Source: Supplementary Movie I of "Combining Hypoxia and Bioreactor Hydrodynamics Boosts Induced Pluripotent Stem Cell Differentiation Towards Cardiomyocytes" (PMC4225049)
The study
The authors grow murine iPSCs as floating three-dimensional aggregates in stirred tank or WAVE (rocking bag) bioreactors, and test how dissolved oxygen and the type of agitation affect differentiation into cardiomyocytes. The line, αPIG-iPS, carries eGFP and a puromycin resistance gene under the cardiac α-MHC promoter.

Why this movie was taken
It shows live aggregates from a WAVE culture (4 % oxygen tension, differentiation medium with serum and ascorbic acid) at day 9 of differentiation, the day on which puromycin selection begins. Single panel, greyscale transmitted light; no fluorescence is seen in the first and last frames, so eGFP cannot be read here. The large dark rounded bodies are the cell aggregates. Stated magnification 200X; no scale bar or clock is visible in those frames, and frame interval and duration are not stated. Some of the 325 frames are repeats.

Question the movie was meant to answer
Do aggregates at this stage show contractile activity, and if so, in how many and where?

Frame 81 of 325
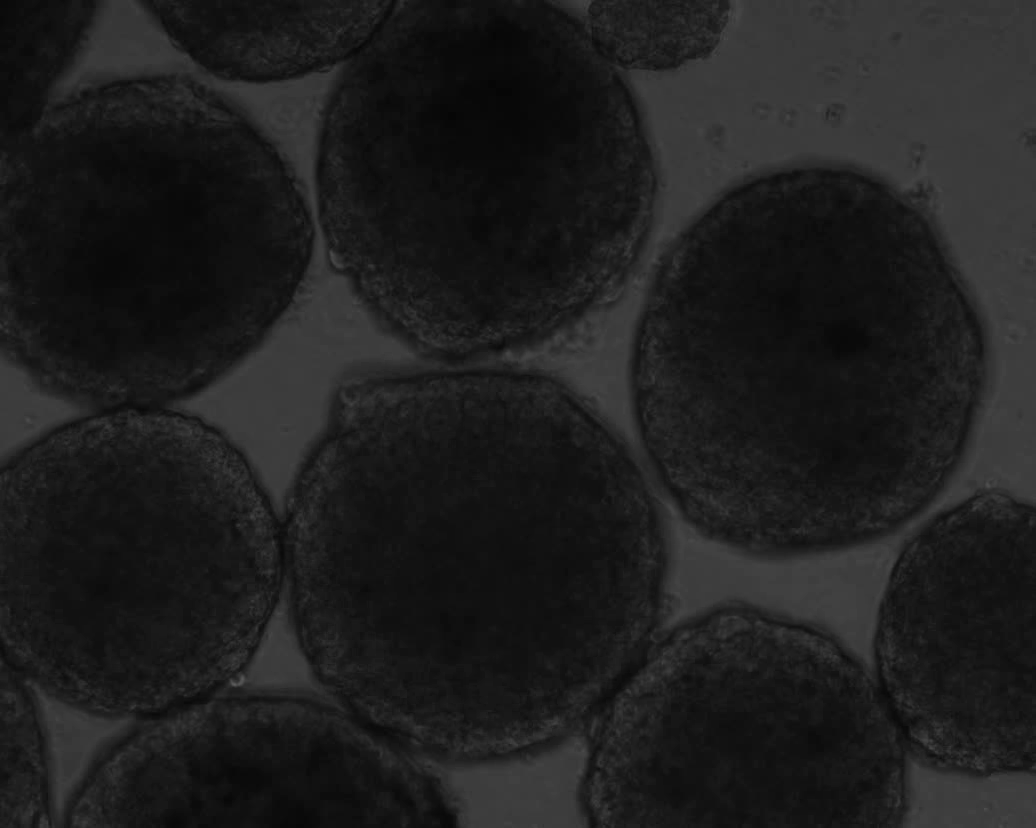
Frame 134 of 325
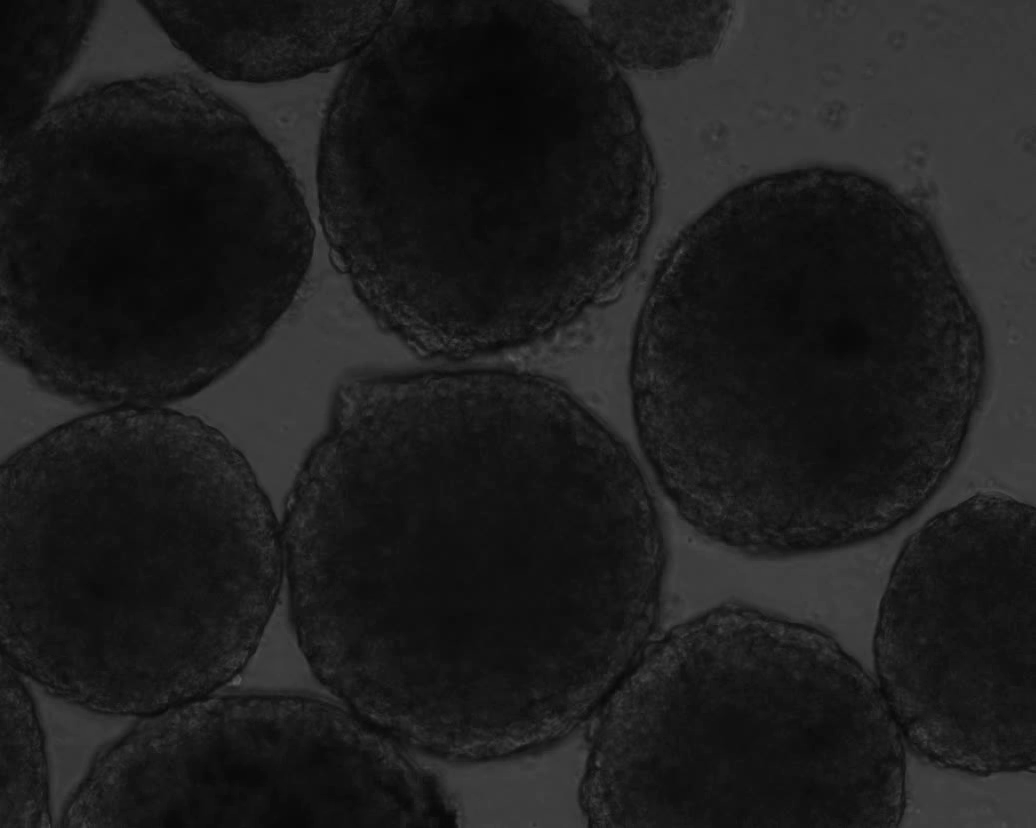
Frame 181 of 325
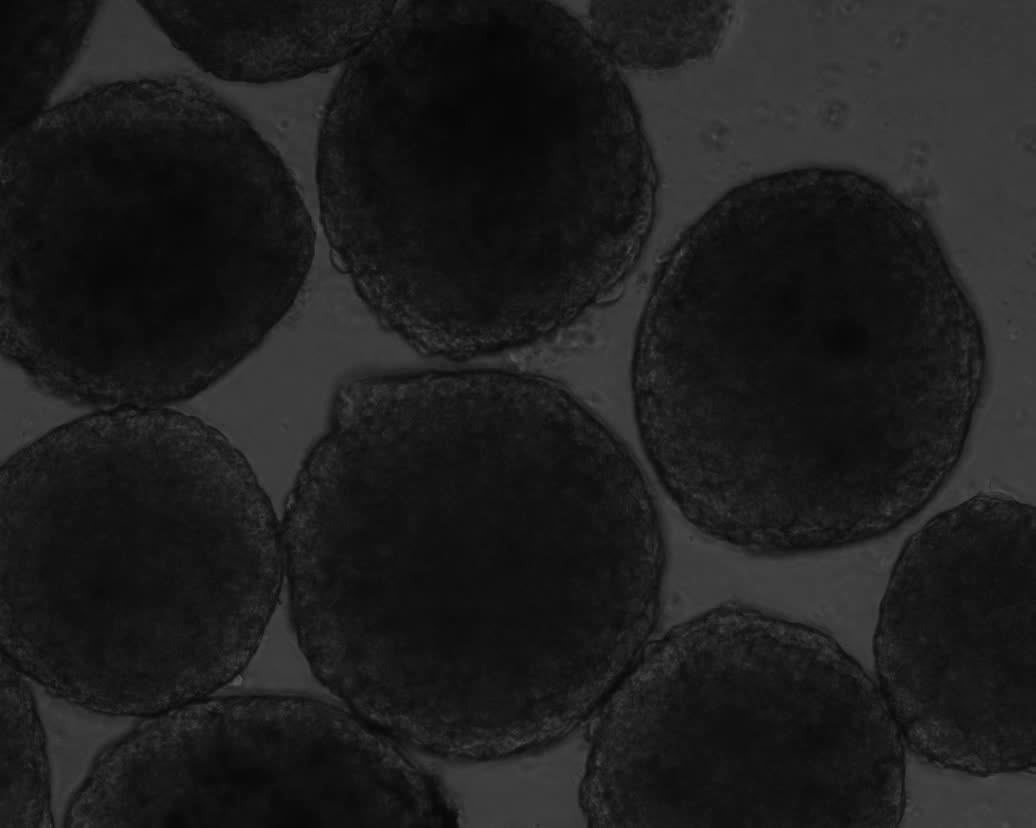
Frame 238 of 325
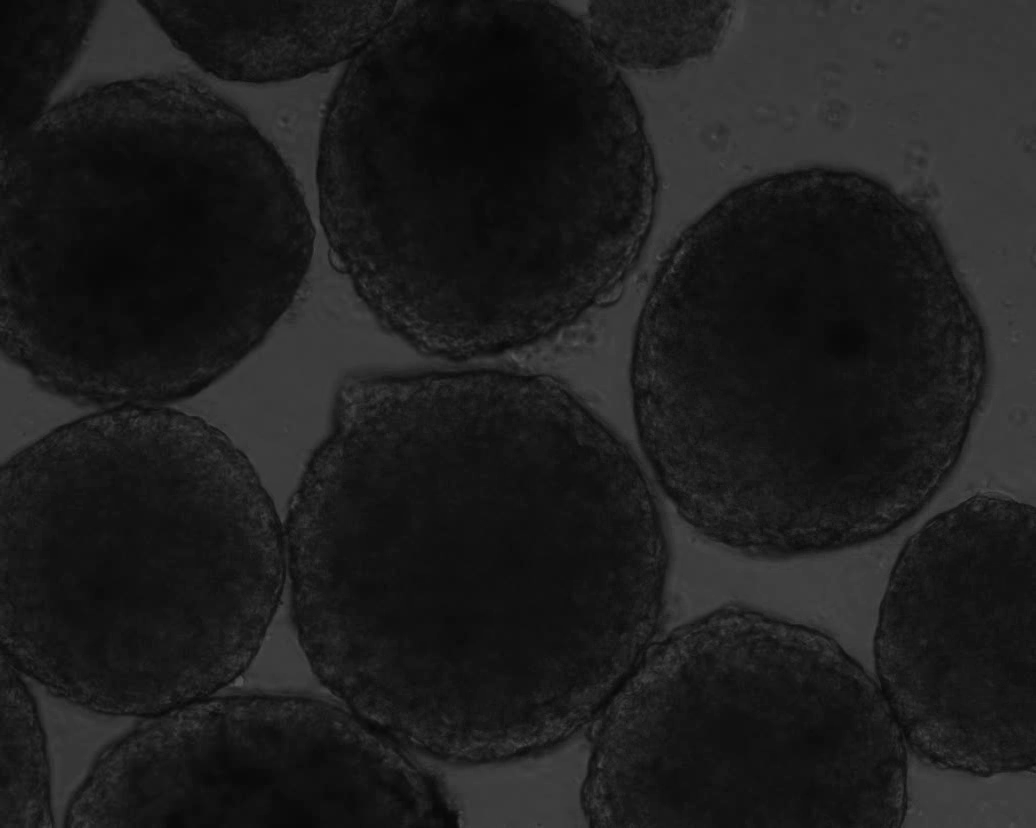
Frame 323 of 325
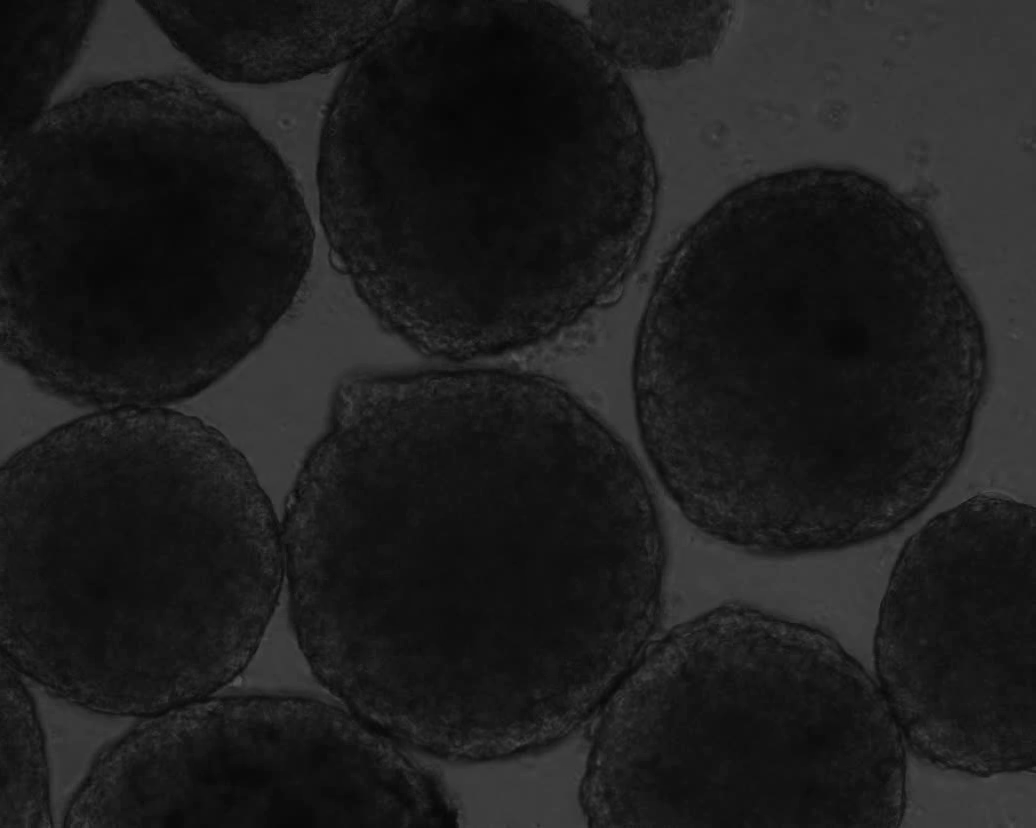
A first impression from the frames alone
Pauses cluster near 1.6 times the usual interval rather than twice. Notes and frames: intervals of about 35 to 40 frames are interrupted by pauses of about 60 to 65 in four aggregates, while the right one stays at 34 to 36, so repeated or dropped frames cannot explain them. Established knowledge: a blocked beat from an undisturbed clock should give a doubled interval. Inference: a non-integer pause suggests pacemaker reset, for example a subthreshold discharge, concealed input from a second focus, exit block with lengthening delay (Wenckebach-type), or delayed reloading of calcium stores. The lower-right aggregate's usual interval is also about 60, so it might be persistently in the long state; that link is a guess.

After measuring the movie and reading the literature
Beating clumps pause for 1.6 beats, not two
In a dish of beating mouse stem-cell clumps, three of twelve clumps measured repeatedly pause for about 1.6 of their usual beat intervals rather than two, which resembles a known heart rhythm in which a signal is delayed and then dropped, though this movie cannot show the cause.

The cause of these pauses cannot be told from this movie: the test that would decide, voltage or calcium imaging during a pause, does not exist here, and the timing tests I could run came out non-significant. The pauses themselves are real.

Of twelve aggregates measured, three (top edge, upper left, bottom) pause twice each and a fourth (central upper) once. The seven pauses last 60 to 64 frames against usual intervals of 33 to 45, a ratio of 1.61. Two usual intervals would give about 76, and each pause is shorter than twice that aggregate's shortest interval. This survives dropping the weakest aggregate, adding timing error, and removing neighbours' twitches. Playback is not the cause: the repeat cadence is constant, pauses come at different times in different aggregates, and five others stay regular. Inside the pauses the aggregate's own movement is at most 0.16 to 0.28 of a twitch, so a full beat was not overlooked, but a small one could be.

Two aggregates complicate the picture. Lower right beats steadily at 60. Left-mid, which I first left out, shows one interval of 38 and then 54 to 56, though its last two beats overlap neighbours. Neither fits one neat pause class. Both are what the first reader's persistent long state would look like, or a 2:1 block, or simply slow clocks.

The first reader argued that a non-integer pause suggests a reset pacemaker. It need not. In sinoatrial Wenckebach block the pause is also shorter than two cycles. The bottom aggregate repeats three beats and a pause spanning four cycles of 35 frames, with delays that grow and reset; upper left spans four cycles of about 33.8, close to the aggregate touching it. I put this first at about 40%, for those two only. Against it, interval order is no better than shuffled in any of the four, upper left is not locked to its neighbour beyond controls, two aggregates that do not touch look just as locked, and top edge and central upper fit a clock poorly. A two-state oscillator and a silent reset remain live.

The other three movies cannot test it. The paper says only that almost all aggregates contract by day 9; Figures 1 to 5 and 7 and the supplement give no aggregate rhythm. Grouped beating with a short pause is known in patients. What is left is its occurrence in three floating stem-cell aggregates. Minutes-long recordings would show whether the grouping repeats.

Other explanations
1. Two-state or slowly reloading oscillator, about 25% (raised). For: long intervals are tight; left-mid goes from one interval of 38 to several of 54-56, and lower right stays at 60, which is what a persistent long state would look like. Against: left-mid's later beats overlap neighbours; lower right never shows a short interval; 55 is not 60. A hidden 2:1 block at 27-30 frames would also give these two.
2. Reset by a silent discharge or second focus (first reader), about 20%. For: predicts a non-integer pause without a large twitch. Against: no second focus seen, though small events below 0.2-0.3 of a twitch would be missed.
3. Electrical coupling or stretch from touching neighbours, about 13%. For: both upper-left pauses end on a corner beat (104, 239). Against: no contact pair is significant; top edge and central upper swap order.
4. Playback, compression or passive pulling, below 2%. Against: constant repeat cadence, pauses at different times, steady neighbours, and pauses persist after unmixing.

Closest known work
Nearest: PMC12905712 (opened), clinical sinoatrial Wenckebach with grouped beats and a noncompensatory pause. Same timing signature; a human ECG.
PMC11099791 (opened): dogs with hypothesised exit block; intervals cluster near multiples of the shortest, unlike the 1.6 here.
PMC4337365 (opened): review naming exit block as a cause of long pauses.
PMC6773847 (opened): beat-rate variability in human embryoid bodies; Poincare plots mostly ellipsoid. Nearest in tissue, different rhythm.
PMC8178324 (opened): interval fluctuation in cardiomyocyte clusters; no pauses in the passages returned.
PMC8633008 (opened): video beating of mouse embryoid bodies; averages, no pauses in the passages returned.
Left as new: grouped pauses of about 1.6 intervals in 3 floating iPSC aggregates. Older work on propagation failure in ES-cell-derived cardiomyocytes is recalled only; my search did not find it, so novelty of even the setting is uncertain.

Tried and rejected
Corner driving upper left looked convincing by eye but failed the shuffled control (p = 0.185); kept as a lead only. Bottom-left corner driving bottom: delays keep growing. Top edge driving central upper or the reverse: order swaps. Lower right as a 2:1 follower of right edge: 60 / 26.2 = 2.3. Hidden-clock fits as proof: two free parameters fit most short series. My first statement of a clean gap at 45-60 had left out left-mid and was narrowed after checks.

